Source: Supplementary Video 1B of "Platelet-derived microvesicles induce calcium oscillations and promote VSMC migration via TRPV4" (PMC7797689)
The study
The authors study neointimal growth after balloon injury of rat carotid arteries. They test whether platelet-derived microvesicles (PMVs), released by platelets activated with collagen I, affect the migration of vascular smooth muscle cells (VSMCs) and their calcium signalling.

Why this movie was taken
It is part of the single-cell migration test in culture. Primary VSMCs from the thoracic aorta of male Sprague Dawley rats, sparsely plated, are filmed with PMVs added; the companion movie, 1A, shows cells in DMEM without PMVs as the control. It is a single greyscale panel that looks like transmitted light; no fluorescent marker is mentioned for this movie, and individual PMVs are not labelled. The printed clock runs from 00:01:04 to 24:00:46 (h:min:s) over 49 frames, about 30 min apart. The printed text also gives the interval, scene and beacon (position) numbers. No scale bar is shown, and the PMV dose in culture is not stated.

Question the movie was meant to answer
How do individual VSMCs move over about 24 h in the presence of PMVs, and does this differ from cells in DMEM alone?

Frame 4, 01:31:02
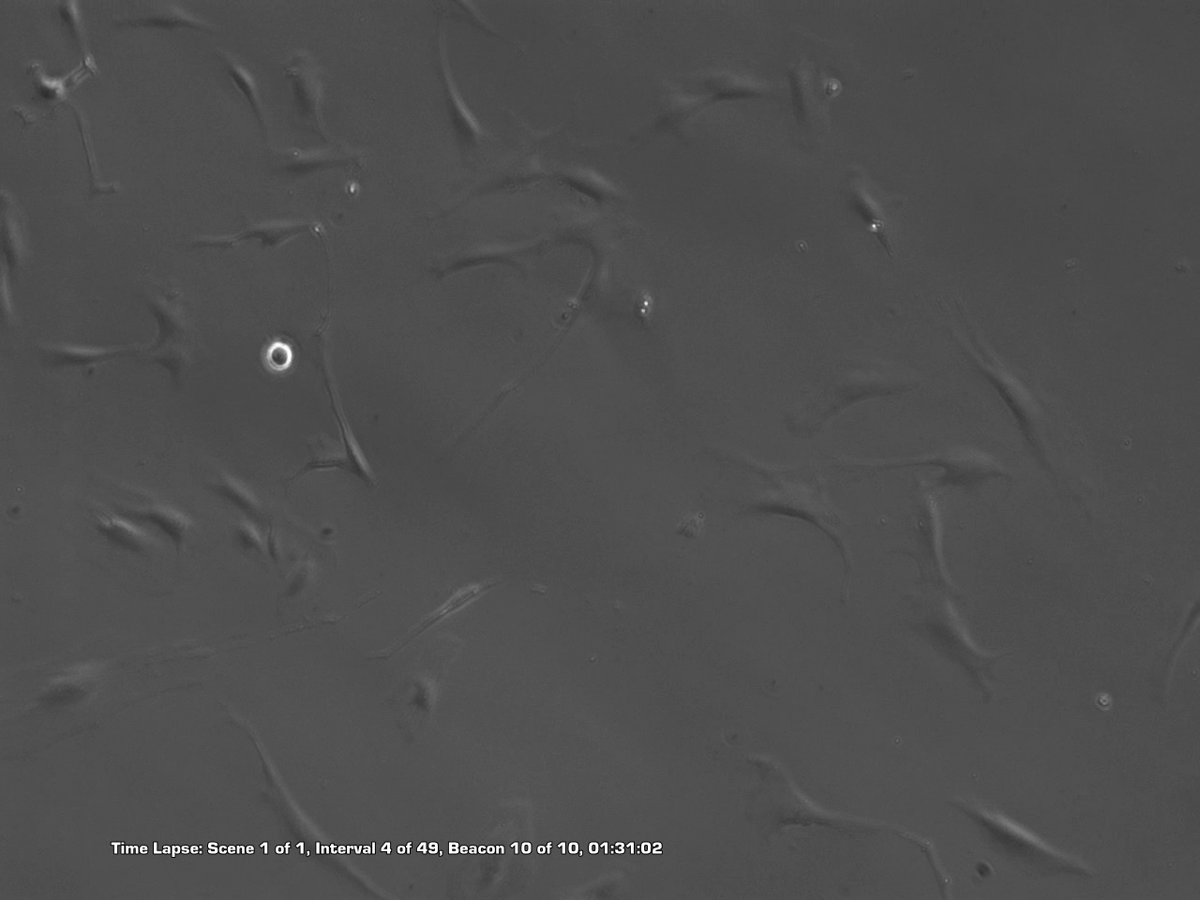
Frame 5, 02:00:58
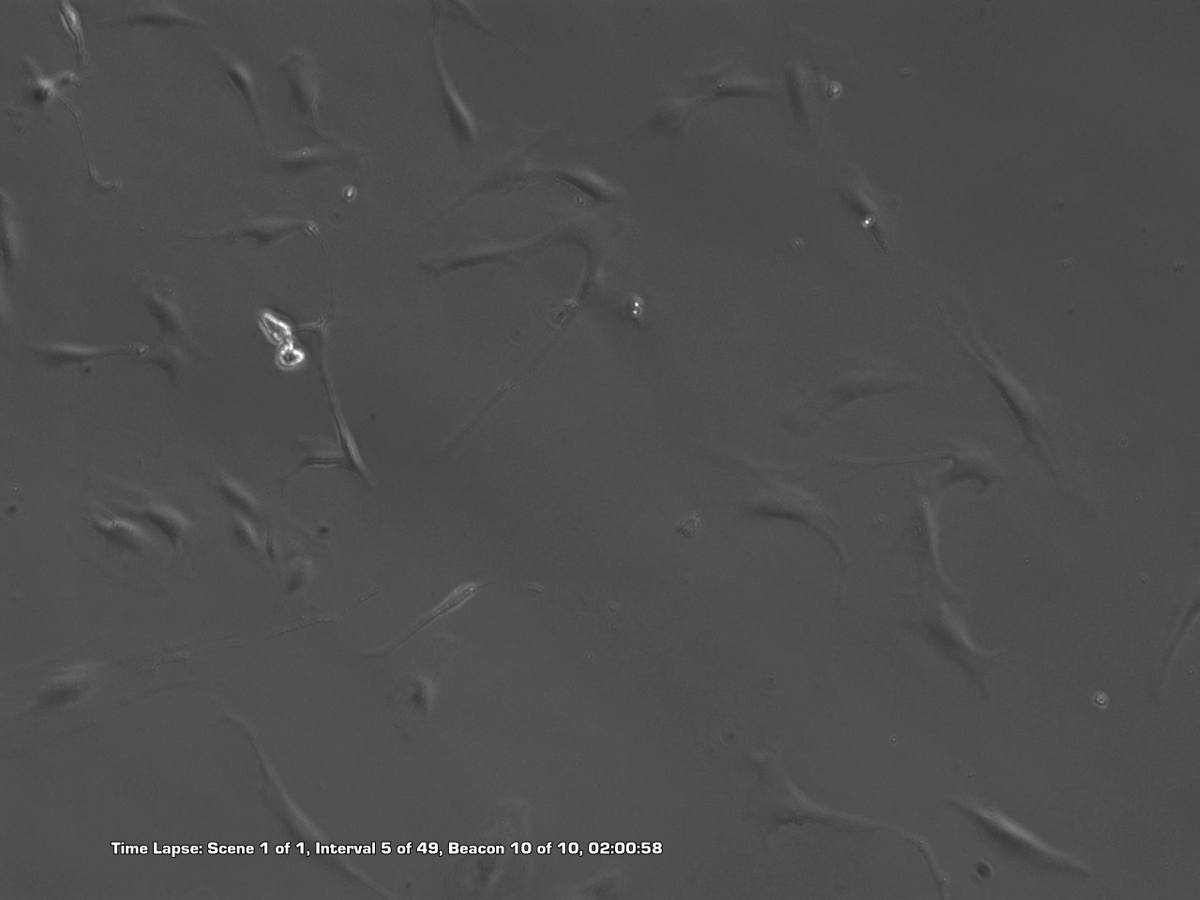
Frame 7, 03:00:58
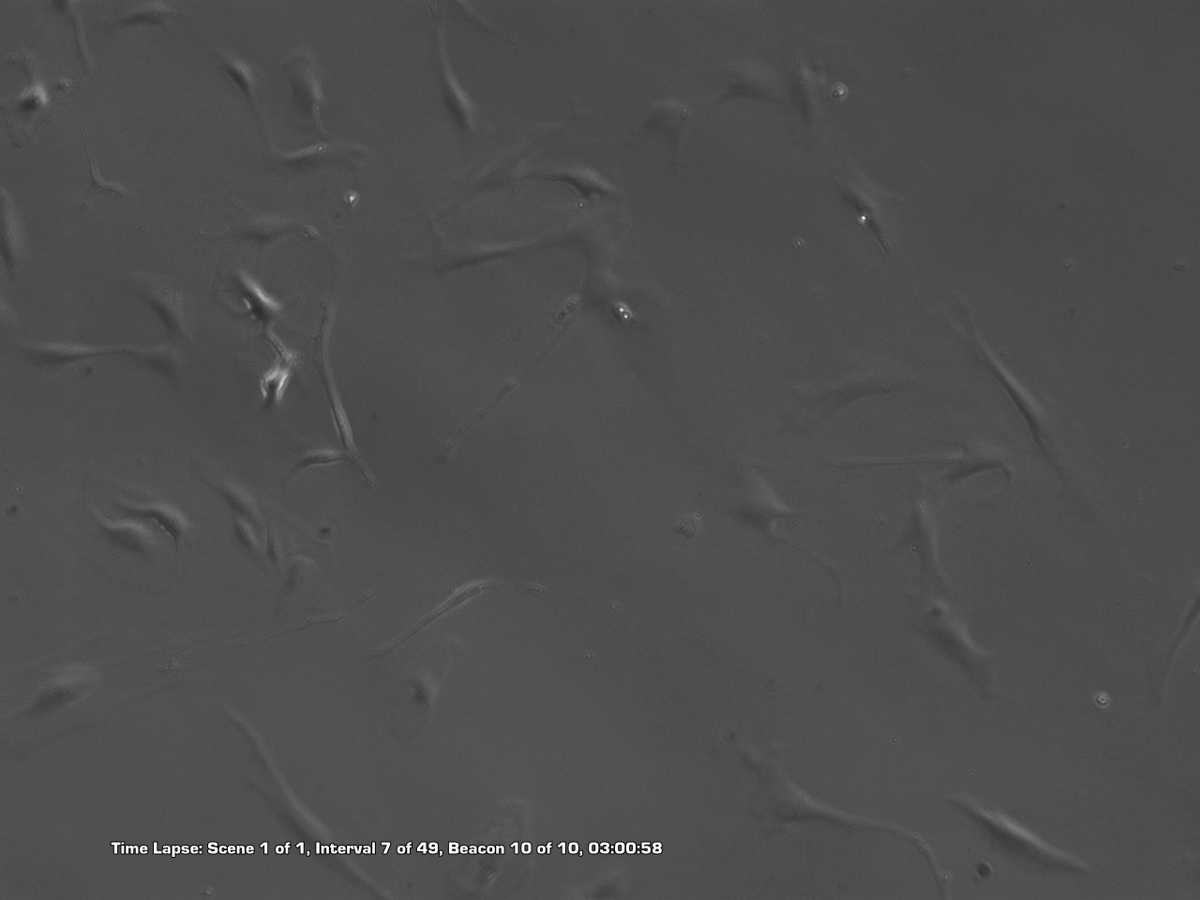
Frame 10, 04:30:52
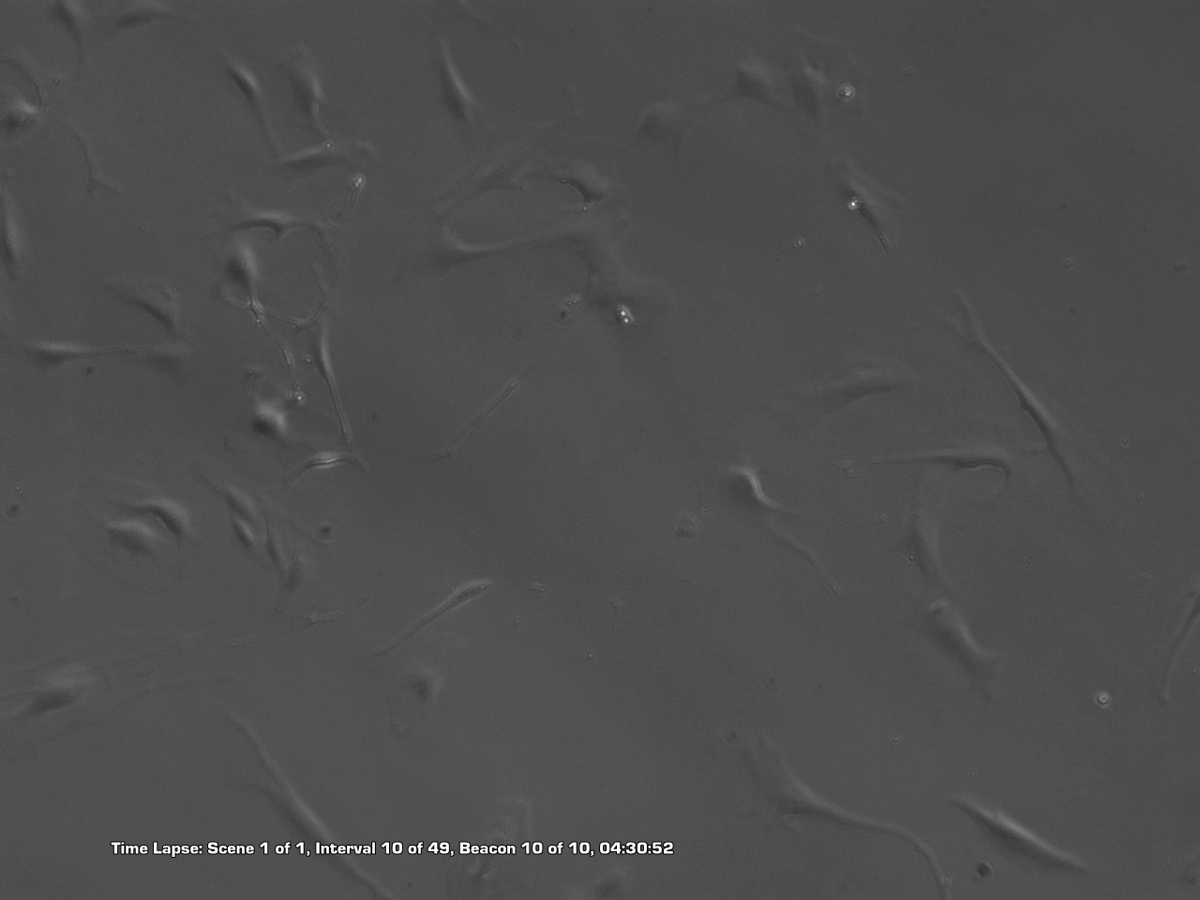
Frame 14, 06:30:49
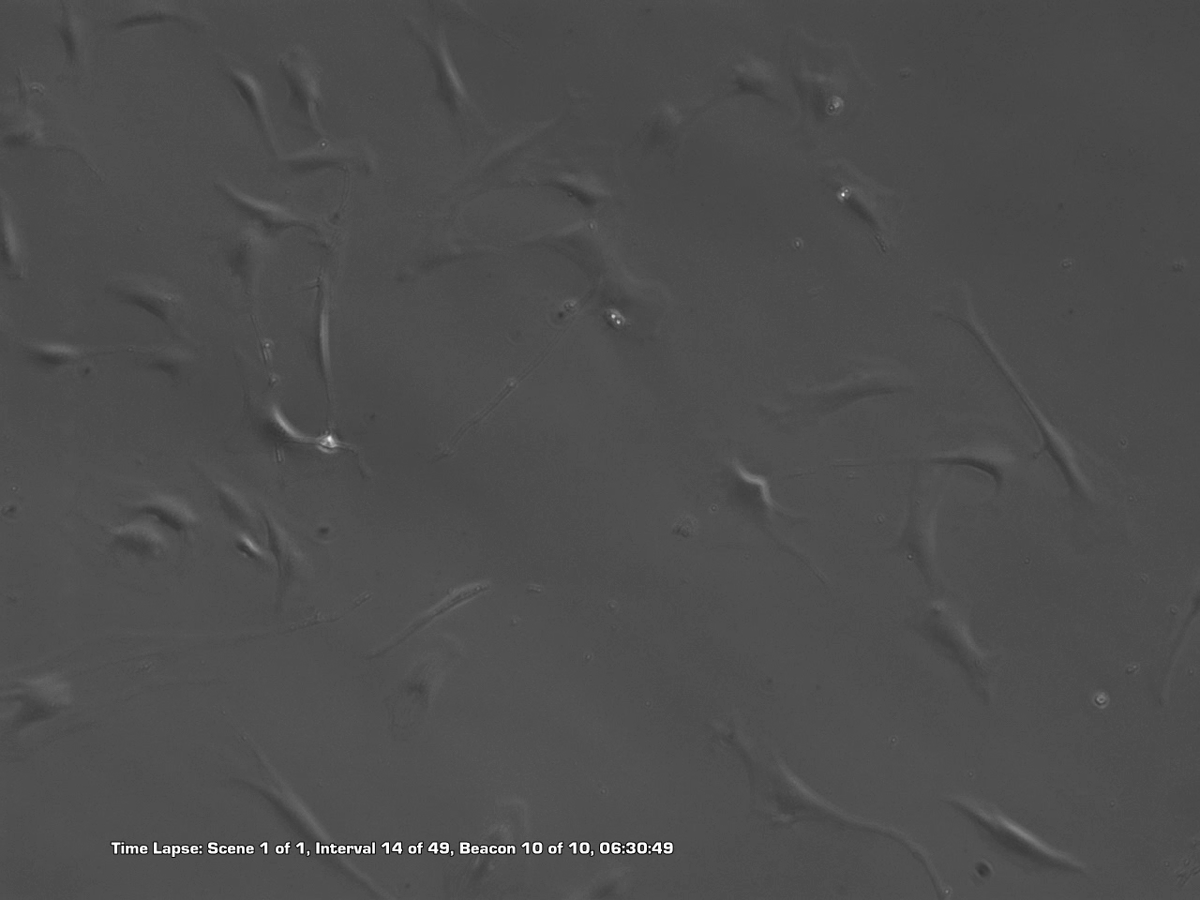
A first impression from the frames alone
A VSMC reverses and ends on the site where its own old tail had been anchored. Seen: the body crawls toward the left edge while the hooked tip of its trailing process stays fixed until about frame 14. The process fades by about frame 16. Around frames 21-24 a pointed extension again ends close to that old tip position. The body then moves that way, and by frames 46-49 the triangular cell sits almost on the former tip site. The notes describe the reversal but not this match of positions. Inference: retained adhesion remnants, retraction fibres or deposited matrix may act as a local memory track, or a tail too thin to see never fully released. Either would let a cell shuttle over the same ground and keep net displacement low despite active crawling.

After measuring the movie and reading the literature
The cell never let go of its tail
In one muscle cell that seemed to crawl away, lose its tail and later return to the same spot, a thin faint line still joined body and tail tip in every frame, so it most likely moved back along a process it had never lost.

The first reader saw a smooth muscle cell crawl to the left edge, lose its tail, and later send an extension to the old anchoring point before moving onto it. This is one cell. The position match is real; the disappearance, which makes it interesting, is not.

What cannot be tested comes first. No label shows membrane, adhesions or matrix, PMVs are invisible, and one cell gives no rate. Whether the tail was adhering, or caused the reversal, is untested.

After registration to four specks, the tail tip of frames 14-18 and the pointed front of frames 21-24 coincide within about 3 px, by eye. The body was 105-110 px away in frames 6-12 and 21-24 px away at frames 48-49.

Between those times the tail stays visible. A thin beaded line in frames 14-17 becomes the smooth edge of a broadening triangle by frames 19-21, then the new front. I traced the best curved path from body to tip in frames 11-24 and compared it with 25 identical searches on empty background. The tail won in 14 of 14 frames, even on its weakest 10 px. Frame 21 won only narrowly (0.33 against 0.30). A straight-segment test agrees. A fixed-cut kymograph lost the end of the tail, but also failed where the cell was plainly present. I favour the reader's second option, a tail too thin to see that was never released, at about 85%. Material left on the dish could look similar, and a second strand merging at the field edge means another cell cannot be fully excluded. The front then passed the site by about 75 px, so the cell was not heading for that spot alone.

Counts do not favour a general rule. Of four long-tailed cells followed, one returned. A neighbour kept a faint tail but did not travel to its tip; another left a remnant and did not come back. In control 1A, an anchored tail shortened without return. So a retained tail is not enough to bring a cell back.

The paper reports only mean migration distance, on a curve that looks like cumulative path, in which shuttling would count as migration (inference). The nearest paper opened shows MDCK cells reversing at the edge of their own deposited footprint; another shows rear protrusions changing direction in Cdc42-depleted keratinocytes. What is left as new is a single smooth muscle example of re-spreading along a retained process. Interest is low.

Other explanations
1) Tail released, and the cell later guided back by adhesion remnants or matrix (spatial memory): about 6%. For: front returns within about 3 px. Against: the edge never disappears; the front goes about 75 px past the site; a neighbour that left a visible remnant near x=840-870, y=460 was not drawn back by frame 49 (1 of 1). A line of detached material left on the dish would also pass a check, so this is not excluded.
2) A different cell came in from the left edge: about 7%. For: a second bright strand merges with the body in frames 19-22, and the body is partly out of view. Against: a low-contrast sheet joins body and tip throughout.
3) Stage drift creating the match: excluded by registration to specks.
4) Chance crossing of old ground: about 2% as the whole story; its rate cannot be measured from one cell.
5) A PMV effect: cannot tell; PMVs are unlabelled and n = 1.

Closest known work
Nearest opened: PMC8257581 (passages). MDCK cells on fibronectin lines and 2D patterns reverse at the edge of ground they already visited, guided by deposited footprints; fibronectin and laminin were found. Same: a crawling cell reverses over its own ground and overshoots. Differs: epithelial cells, patterned surface, demonstrated footprint; here the process appears never to detach, so no footprint is needed.
PMC10881163 (passages): Cdc42-depleted keratinocytes make protrusions at the trailing edge that often change migration direction. Same: the rear becomes protrusive and direction changes. Differs: knockdown, keratinocytes.
Not opened: PMC7380942 (RhoA/Rac1 at front and rear) and PMC5088226 (long time-lapse of smooth muscle cells).
Left as new: only one untreated-for-adhesion VSMC example in which the old tail stays attached in view for hours and becomes the front.

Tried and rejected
Whole-image phase correlation for drift: rejected, moving cells biased it. Twenty-five features tried as fiducials; four agreed. Straight-axis kymograph: lost the tail's end and also failed on later frames with the cell present. Automatic body tracker: failed in frames 39-47. First run of the curved-path test gave no output; the cropped version ran. Memory reading from the neighbour's remnant: no return, 1 of 1. Literature searches found no closer match.

